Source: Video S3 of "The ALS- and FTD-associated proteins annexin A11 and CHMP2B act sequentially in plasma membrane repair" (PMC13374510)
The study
The authors damage the plasma membrane of cultured human CAL-51 cells (a breast cancer line) with a laser or a pore-forming toxin, and test what ESCRT-III proteins and annexins, some linked to ALS and frontotemporal dementia, do there.

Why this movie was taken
To image the ESCRT-III protein CHMP2B together with possible upstream factors. Live cells stably express CHMP2B-L-mEGFP (green) and one mCherry fusion (magenta in the ANXA11 clip): ALG-2, a calcium-binding ESCRT-associated protein, or annexin ANXA7 or ANXA11, which bind membranes in a calcium-dependent manner. No mutant or drug is used. A multi-photon laser (800 nm) ablates a single pixel at the plasma membrane at T = 0, marked by an arrowhead. Clips are joined one after another, with text cards; the first card names ANXA7 and the last clip is ANXA11. The legend also lists ALG-2, but its position is unsure. Frames are 5 s apart; the printed clock belongs to each clip and reads 380 s at the end of the last. Scale bar 5 µm.

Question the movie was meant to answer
Where and when does each labelled protein change after laser damage, and how do the two colours compare in time and position?

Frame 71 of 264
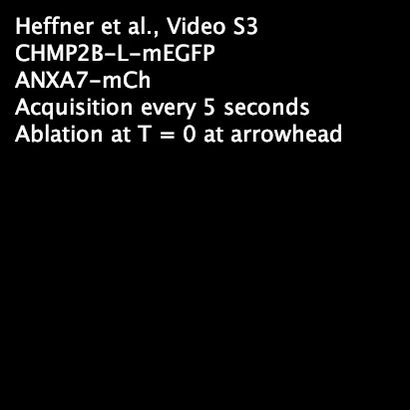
The system is the plasma membrane of a CAL-51 cell and the repair machinery held ready beneath it. A wound lets calcium in, making influx both the danger and the alarm. In other work, calcium drives annexins such as ANXA7 onto acidic phospholipids, ANXA7 brings in the calcium sensor ALG-2 and then ALIX (PMC6491720), and ESCRT-III subunits, including CHMP2B, polymerise to constrict and cut membrane.

The first clip, before this card, pairs ALG-2 with CHMP2B. In the 0 s frame ALG-2 leaves its diffuse resting state for discrete spots across the cytoplasm, many well beyond 10 µm from the wound, so calcium has probably risen cell-wide; ER exit sites are likely, since calcium sends ALG-2 there (PMC10614929). At the wound ALG-2 builds more slowly, peaking near 60–70 s. CHMP2B puncta appear by 25 s in a shell several micrometres deep. The shell closes in, from 6–7 µm at 50 s to 2–3 µm by 110 s, while its puncta largely stay put, so new assembly nearer the wound and loss behind probably move the front. By 245 s a compact ALG-2 clump remains at the margin, capped on its cytoplasmic side by CHMP2B overlapping ALG-2; the distant ALG-2 spots gathered no visible CHMP2B.

This card opens the ANXA7 pair. If ANXA7 acts upstream, it should reach the wound before CHMP2B, though order alone would not prove recruitment.

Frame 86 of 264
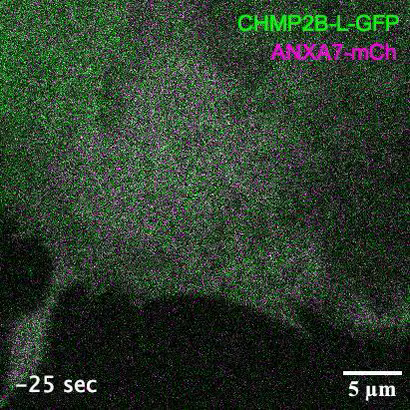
The unwounded cell holds both proteins in reserve, spread through its cytoplasm rather than gathered at the plasma membrane. At 25 s before ablation, CHMP2B and ANXA7 give a diffuse, overlapping haze that ends at the cell's curved free margin, with no convincing bright rim or cluster there. This fits what is known of both families: with cytosolic calcium near 100 nM, annexins bind membrane weakly, and ESCRT-III subunits stay largely as closed, autoinhibited monomers until something nucleates them on a membrane. A soluble pool lets repair begin by diffusion, with no need to make new protein.

CHMP2B outweighs ANXA7 in one area well behind the margin, perhaps a neighbouring cell with a different expression level or a compartment that holds less ANXA7; this frame cannot separate them. The signal is weak and noisy, so small assemblies or a thin membrane-bound fraction could be missed. This is the baseline against which any gathering at the wound should be judged.

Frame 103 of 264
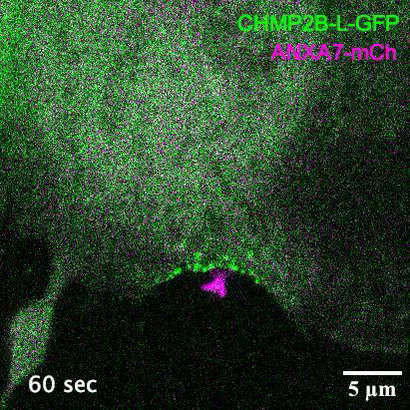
The wounded cell answers in two stages: ANXA7 almost at once, CHMP2B tens of seconds later. ANXA7 already gathers in the 0 s frame and by 5–10 s fills a graded dome reaching about 5 µm into the cytoplasm, probably where incoming calcium drives it onto plasma and internal membranes. By 15 s the dome has collapsed into a compact cluster at the wound, consistent with calcium falling as the hole is plugged, though calcium and sealing are not measured here. Over 10–25 s the cytoplasmic edge draws back about 2 µm, leaving the ANXA7 cluster outside it, near the original margin, perhaps as a clump of cross-linked damaged membrane.

CHMP2B shows at most a faint gathering at 40 s and a clear one from about 45 s. By 60 s it forms puncta along some 8–9 µm of the retracted edge, with a few deeper, flanking and lying behind ANXA7 with little overlap. Such puncta probably mark ESCRT-III assembling on surrounding membrane for remodelling or shedding. ANXA7 could act upstream, but the separation argues against simple co-assembly into one structure.

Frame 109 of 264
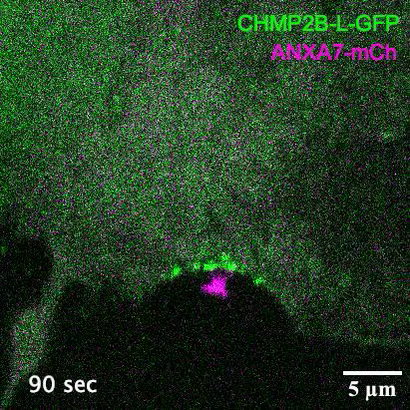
The wound edge has stopped retracting, and CHMP2B is now reorganising there rather than spreading. The many fine puncta seen at 60 s give way, mostly by 70–75 s, to fewer, larger patches. By 90 s these form a nearly continuous band about 3–4 µm long directly behind the ANXA7 cluster, with separate patches on either flank, and most of the scattered deeper puncta are gone. Small assemblies may be growing or merging while others disassemble, perhaps through VPS4-driven subunit turnover; 5 s sampling cannot tell these apart.

ANXA7 hardly changes in place, shape or brightness, as expected of a cross-linked membrane plug, and CHMP2B still does not enter it. The two proteins sit side by side, so ESCRT-III probably works on the membrane bordering the plug. No shedding is visible.

The cytoplasmic haze dims for both proteins after 65 s, in a neighbouring process too by 90 s, so a focus shift or bleaching is likelier than CHMP2B being used up.

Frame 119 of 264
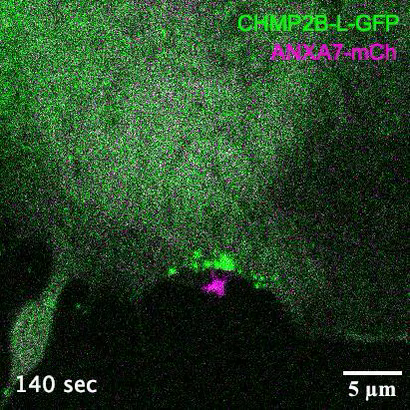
CHMP2B persists on the membrane behind the plug and concentrates further, so the ESCRT-III response is still being remodelled more than a minute after it began. From about 115 s the thin band thickens near its centre, and by 140 s it holds a mass roughly 1.5–2 µm across, with small puncta about 1 µm deeper and others along both flanks. Continued subunit addition, clustering of nearby assemblies or membrane folding inward could each produce this. Lasting patches could reflect ongoing subunit turnover or stable polymer, which this movie cannot distinguish.

ANXA7 stays as a compact clump just outside the CHMP2B zone, with little change and still little overlap. The edge neither re-advances nor visibly sheds the clump, so removal of damaged membrane remains unproven.

The cytoplasmic haze recovers by 140 s, in the neighbouring process too, so the earlier dimming was probably focus drift rather than bleaching or depletion; drift may also alter which puncta are visible.

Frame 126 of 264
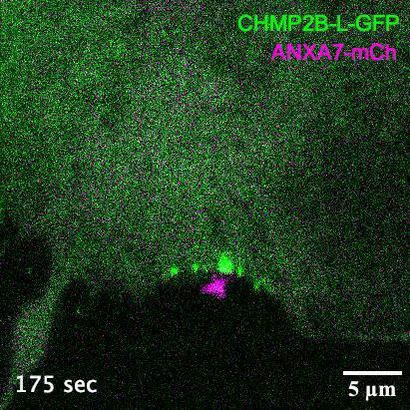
The CHMP2B response is resolving from a ragged band into one dominant assembly with a few isolated satellites. By 175 s the central mass is a compact body about 1.5 µm across, on the cytoplasmic side of the ANXA7 clump. The band that ran beside it has broken into separate puncta along the retracted edge. Selective loss of smaller assemblies while the largest persists would fit VPS4-driven disassembly where remodelling is finished, or merging into the central mass, though no punctum is clearly seen to join it. Some of the thinning may be focus: the haze dims again by 170–175 s, in the neighbouring process too, just as the last deeper puncta fade.

ANXA7 remains anchored and essentially unchanged, its inner tip almost touching the CHMP2B mass without clear overlap. The two therefore still occupy adjoining zones, probably plug and bordering membrane. The edge may be starting to creep back beside the clump, by no more than about half a micrometre, and the clump has not been released.

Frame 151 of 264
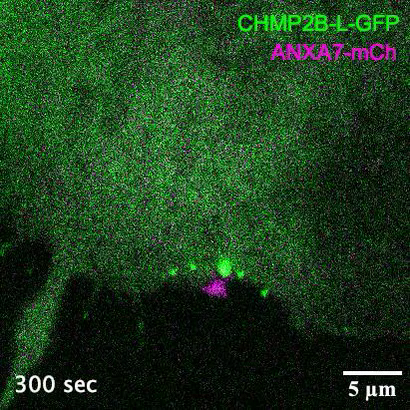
The CHMP2B response has slowed to a near-steady state: the large assembly and about four satellites along the retracted edge persist from 175 to 300 s, with little sign of new recruitment or wholesale disassembly. The main body stays about 1.5 µm across. The most distant flanking patch tightens from a smear into a compact punctum while shifting slightly outward along the edge, probably carried by small membrane movements. This weakens my earlier suggestion that VPS4 was clearing the smaller assemblies, since those left after the first pruning have lasted two minutes. They could be stalled polymer, steadily exchanging subunits, or ESCRT-III on membrane that has already been internalised.

The cell begins to reclaim the lost ground: a thin, dim layer of cytoplasm returns beside the clump, by up to about 1 µm on one side and about half that on the other. This may be slow re-spreading after repair, although a focus shift could add to it. ANXA7 keeps its place and shape, slightly fainter, and its tip abuts the CHMP2B body without obvious mixing. This supports a long-lived plug beside an ESCRT-III zone, with no visible release.

A faint strand beyond the margin to one side of the wound becomes clearer from about 215 s, possibly a fine protrusion or retraction fibre.

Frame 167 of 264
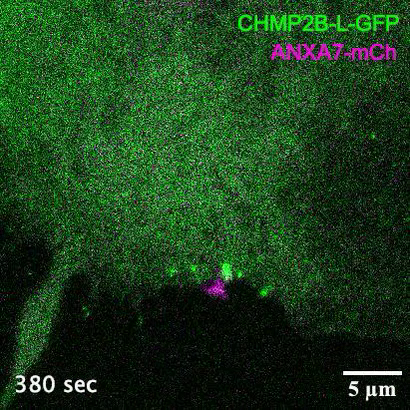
The repaired site remains in its late, slow phase to the end of this clip, with the ANXA7 clump still anchored and the same main CHMP2B assembly and roughly four satellites behind it. The main CHMP2B body narrows from about 1.5 to 1 µm across and becomes elongated toward the clump, which could reflect slow subunit loss, compaction or a turn of the underlying membrane.

From about 315 s, its side nearest the clump looks paler, suggesting that some ANXA7 signal now coincides with it. Limited mixing at the interface is possible, but so is one structure lying above the other, so the zones are best called adjoining rather than strictly exclusive. The farthest flanking patch is elongated again at 380 s, so its earlier tightening was probably reversible movement, not maturation.

At 380 s the clump is still not shed, and the indentation is only partly refilled by dim, thin cytoplasm. If ESCRT-III closed the wound by cutting membrane away, that left no visible release here; the lasting assemblies may be remnants or ongoing remodelling.

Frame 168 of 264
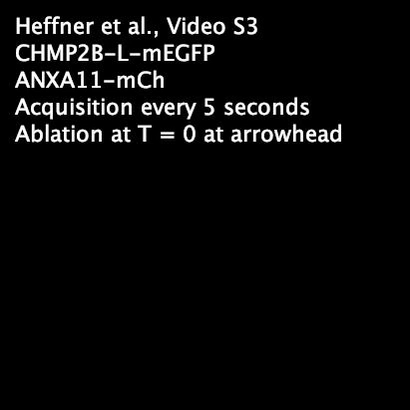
The experiment now moves to a different wounded cell, with ANXA11 replacing ANXA7 as the labelled annexin beside CHMP2B. ANXA11 shares ANXA7's calcium-dependent membrane-binding core and a long, disordered N-terminal region, and both can bind ALG-2, giving each a plausible link to ESCRT-III. In other work, ANXA11's N-terminal region also forms condensates and helps tether RNA granules to lysosomes, and ANXA11 mutations cause ALS, so its behaviour at a wound bears on disease.

If the two annexins act alike, ANXA11 should gather within seconds, well before CHMP2B's roughly 45 s, and settle as a compact clump beside the ESCRT-III zone. A different spread, lifetime or overlap with CHMP2B would suggest a separate role, though differences in wound size or expression between cells could also cause it.

This card shows no cell, so ANXA11's resting distribution and response are still unknown.

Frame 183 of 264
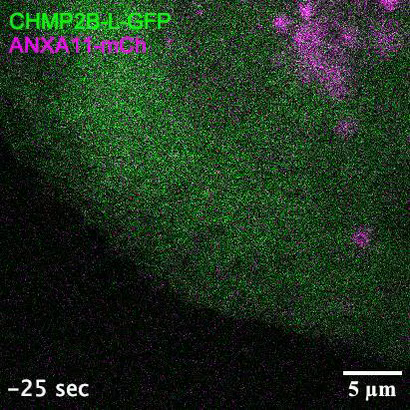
Before wounding, this cell already holds part of its ANXA11 in assemblies deep in the cytoplasm, unlike ANXA7, which was an even haze. At 25 s before ablation, ANXA11 forms rounded spots about 1.5 µm across and an irregular patch about 6 µm long, all roughly 8 µm or more from the free margin; the rest is faint and diffuse. These could be ANXA11 on clustered lysosomes or in condensates, as its disordered N-terminal region allows in other work, or simply aggregates of overexpressed fusion protein; no organelle marker distinguishes them.

CHMP2B remains diffuse up to the margin, with no visible enrichment at the ANXA11 assemblies, so resting ANXA11 clusters do not evidently gather CHMP2B. Its broad brighter zone probably reflects thicker cytoplasm.

Neither protein marks the plasma membrane, so a later gathering there would be a response to injury. The deep assemblies must not be counted as recruitment, though they could release ANXA11 or lock some away.

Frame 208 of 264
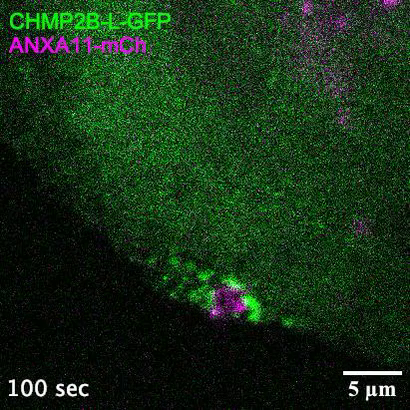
This cell repeats the two-stage response: ANXA11 gathers first, and CHMP2B then assembles around it. ANXA11 is already faintly enriched at the wound in the 0 s frame, and by 15 s fills a zone about 9 µm wide along the margin, probably where calcium entry drives it onto membrane. It contracts sharply from 20 to 25 s, is a 3–4 µm clump by 35 s and then persists. CHMP2B has only sparse puncta beside the clump at 60 s. By 80–100 s it forms a thick arc hugging the clump's inner side, with puncta trailing along one flank. Overlap is limited to the interface, so ANXA11, like ANXA7, probably marks a plug bordered by ESCRT-III remodelling. This clump stays nearer the original margin, with less lasting retraction.

CHMP2B first brightens far from the wound: a grainy band 10–14 µm away appears by 20–25 s, peaks near 40 s and fades by 80 s. Weaker excess fills the space between at 50–60 s, just before the wound-edge arc, so assembly seems to sweep inward as in the ALG-2 cell. Transient binding to membrane along the edge of the calcium-flooded zone would fit; displaced cytoplasm would less easily explain the grain.

The deep ANXA11 assemblies fade gradually; bleaching, focus or release could explain this, so they are not shown to supply the wound.

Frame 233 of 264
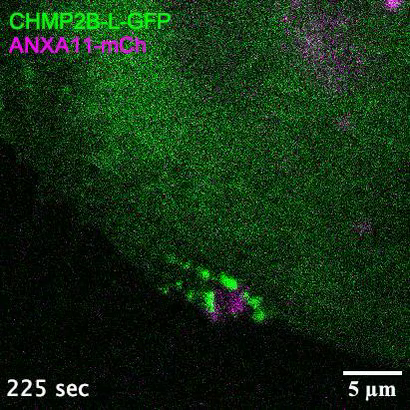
The CHMP2B response is consolidating around the ANXA11 clump: the arc built by 100 s resolves into discrete, compact bodies rather than growing or closing into a ring. By 120–140 s one dense body about 1.5 µm long stands on the clump's inner side. The patch on one flank sharpens into a short bar by 185 s, and the arc's other end splits into two or more spots. Smaller puncta trailing along the margin thin out but mostly persist to 225 s, as after ANXA7. Subunit exchange, local merging or membrane reshaping could all produce this.

ANXA11 keeps its place but dims, while CHMP2B stays bright. The cytoplasmic ANXA11 signal falls in the same proportion, so bleaching is enough to explain it and unbinding need not be invoked. The pale overlap at the bar weakens too, perhaps simply because ANXA11 fades. CHMP2B still borders the clump, and no shedding is visible.

One deep ANXA11 spot is bright again at about 170–215 s and gone by 225 s, so movement or focus, not just steady fading, affects those assemblies.

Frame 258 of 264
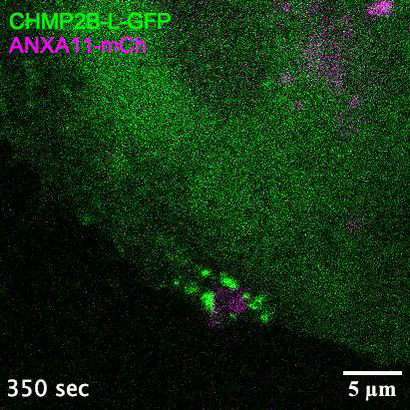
The wound site has settled into the same slow late phase seen with ANXA7: CHMP2B's main bodies hold their places around the ANXA11 clump, while the outlying assemblies are pruned. The most distant trailing puncta, about 6 µm from the clump, are lost by about 310 s, but nearer ones last to 350 s. A thin CHMP2B bridge that links the inner body to its neighbour at 265–310 s has parted by 350 s, and the flanking bar becomes rounder. Net loss of polymer at the periphery, perhaps by VPS4, would fit, as would small membrane movements or focus shifts.

ANXA11's dimming has largely levelled off, and the clump remains about 3 µm across, still bordered by CHMP2B in separate bodies rather than a closed ring. No shedding is visible, so the plug outlasts the main recruitment phase.

Several deep ANXA11 spots are visible again at 350 s, so the earlier fading was not steady depletion; these assemblies probably move through the focal plane.

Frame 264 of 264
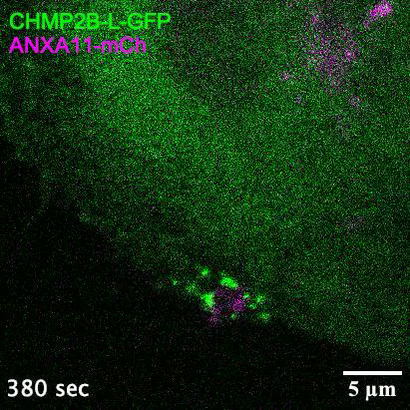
The repaired site barely changes in the last 30 s: CHMP2B stays in the same separate bodies around the ANXA11 clump, with no new recruitment, ring closure or visible shedding. On one flank the CHMP2B patches look slightly smaller and more broken up by 380 s, which could be slow subunit loss or focus. The ANXA11 clump is patchier but stays in place. Deep ANXA11 assemblies also persist, so the wound response has not emptied them.

Across both annexin cells, the annexin gathers at once and contracts into a lasting clump, while CHMP2B assembles tens of seconds later on its border with little overlap. That layout fits an annexin plug shaping where ESCRT-III works on neighbouring membrane, perhaps with ALG-2, which overlapped CHMP2B more in its own clip. A strict requirement looks unlikely: in a companion clip from the same study, CHMP2B still gathers at the wound in a cell treated with ANXA7 and ANXA11 siRNA. A shared calcium trigger with different kinetics would look similar. When the hole sealed is unmeasured here, so late CHMP2B may reflect remodelling after closure.

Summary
A plasma membrane wound lets calcium into the cell. In other systems, calcium drives annexins and ALG-2 onto membrane, while ESCRT-III polymers remodel or cut it. Before wounding, CHMP2B, ALG-2 and ANXA7 were diffuse; ANXA11 was partly in deep assemblies. None clearly marked the plasma membrane.

In the first cell, ALG-2 formed spots across the cytoplasm in the 0 s frame and built up at the wound to a peak near 60–70 s. CHMP2B puncta formed a shell by 25 s that closed in on the wound over about 100 s. In the second, ANXA7 formed a dome at 0–10 s and a clump by 15 s, as the edge drew back about 2 µm. CHMP2B gathered from about 45 s, became a band by 90 s and one main body by 175 s; the indentation later partly refilled. In the third, ANXA11 gathered from 0 s and was a clump by 35 s. CHMP2B formed an arc by 80–100 s, then separate bodies.

The annexins probably mark a plug of cross-linked membrane, and CHMP2B its remodelled border. Neither sealing nor shedding was visible.

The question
The movie answers this, with one cell per protein. All three mCherry proteins respond by the frame marked 0 s (frames 21, 91, 188). The wound signal peaks at about 10 s for ANXA7, 15–20 s for ANXA11 and 60–70 s for ALG-2. CHMP2B follows: by 25 s as a deep shell with ALG-2 (frame 26), and at the wound edge from about 45 s with ANXA7 (frames 100–103) and 55–60 s with ANXA11 (frames 199–200). Each annexin forms a clump with CHMP2B on its cytoplasmic side and flanks, overlapping only at the interface (frames 109, 208). ALG-2 overlaps CHMP2B more, in the closing zone and in the final cap (frames 50, 70). Clumps and CHMP2B persist to the end of each clip (245, 380 and 380 s). The order allows annexins to act upstream but does not show it; a companion clip shows CHMP2B gathering after ANXA7 and ANXA11 siRNA, so they are probably not strictly required.

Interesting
1. CHMP2B assemblies last over five minutes in both annexin cells, but the recording may simply end too soon: in a companion control-siRNA cell they are almost gone by about 545 s. In companion propidium iodide clips, total dye signal stops rising within about 10 s, before CHMP2B gathers, suggesting late ESCRT-III works after closure; dye leaving the focal plane is a caveat. Adding dye at set times after wounding, with FRAP and VPS4 inhibition, would test this.

2. CHMP2B assembly starts away from the wound and sweeps inward, clearly in the ALG-2 cell and more faintly in the ANXA11 cell, where a band 10–14 µm away peaks at 40 s. In the ALG-2 cell the puncta largely stay put while the front moves, so sequential assembly and loss is likelier than transport. Retreating calcium could set the front. Confidence is moderate; a calcium reporter, membrane markers and free mEGFP would test it.

3. Distant ALG-2 spots and deep ANXA11 assemblies do not visibly gather CHMP2B. Either protein clustered on its own may therefore be insufficient, with local membrane damage or high calcium also needed. Confidence is moderate, since expression level may matter. Endogenous tagging and ER exit site, lysosome and RNA markers would identify these structures.

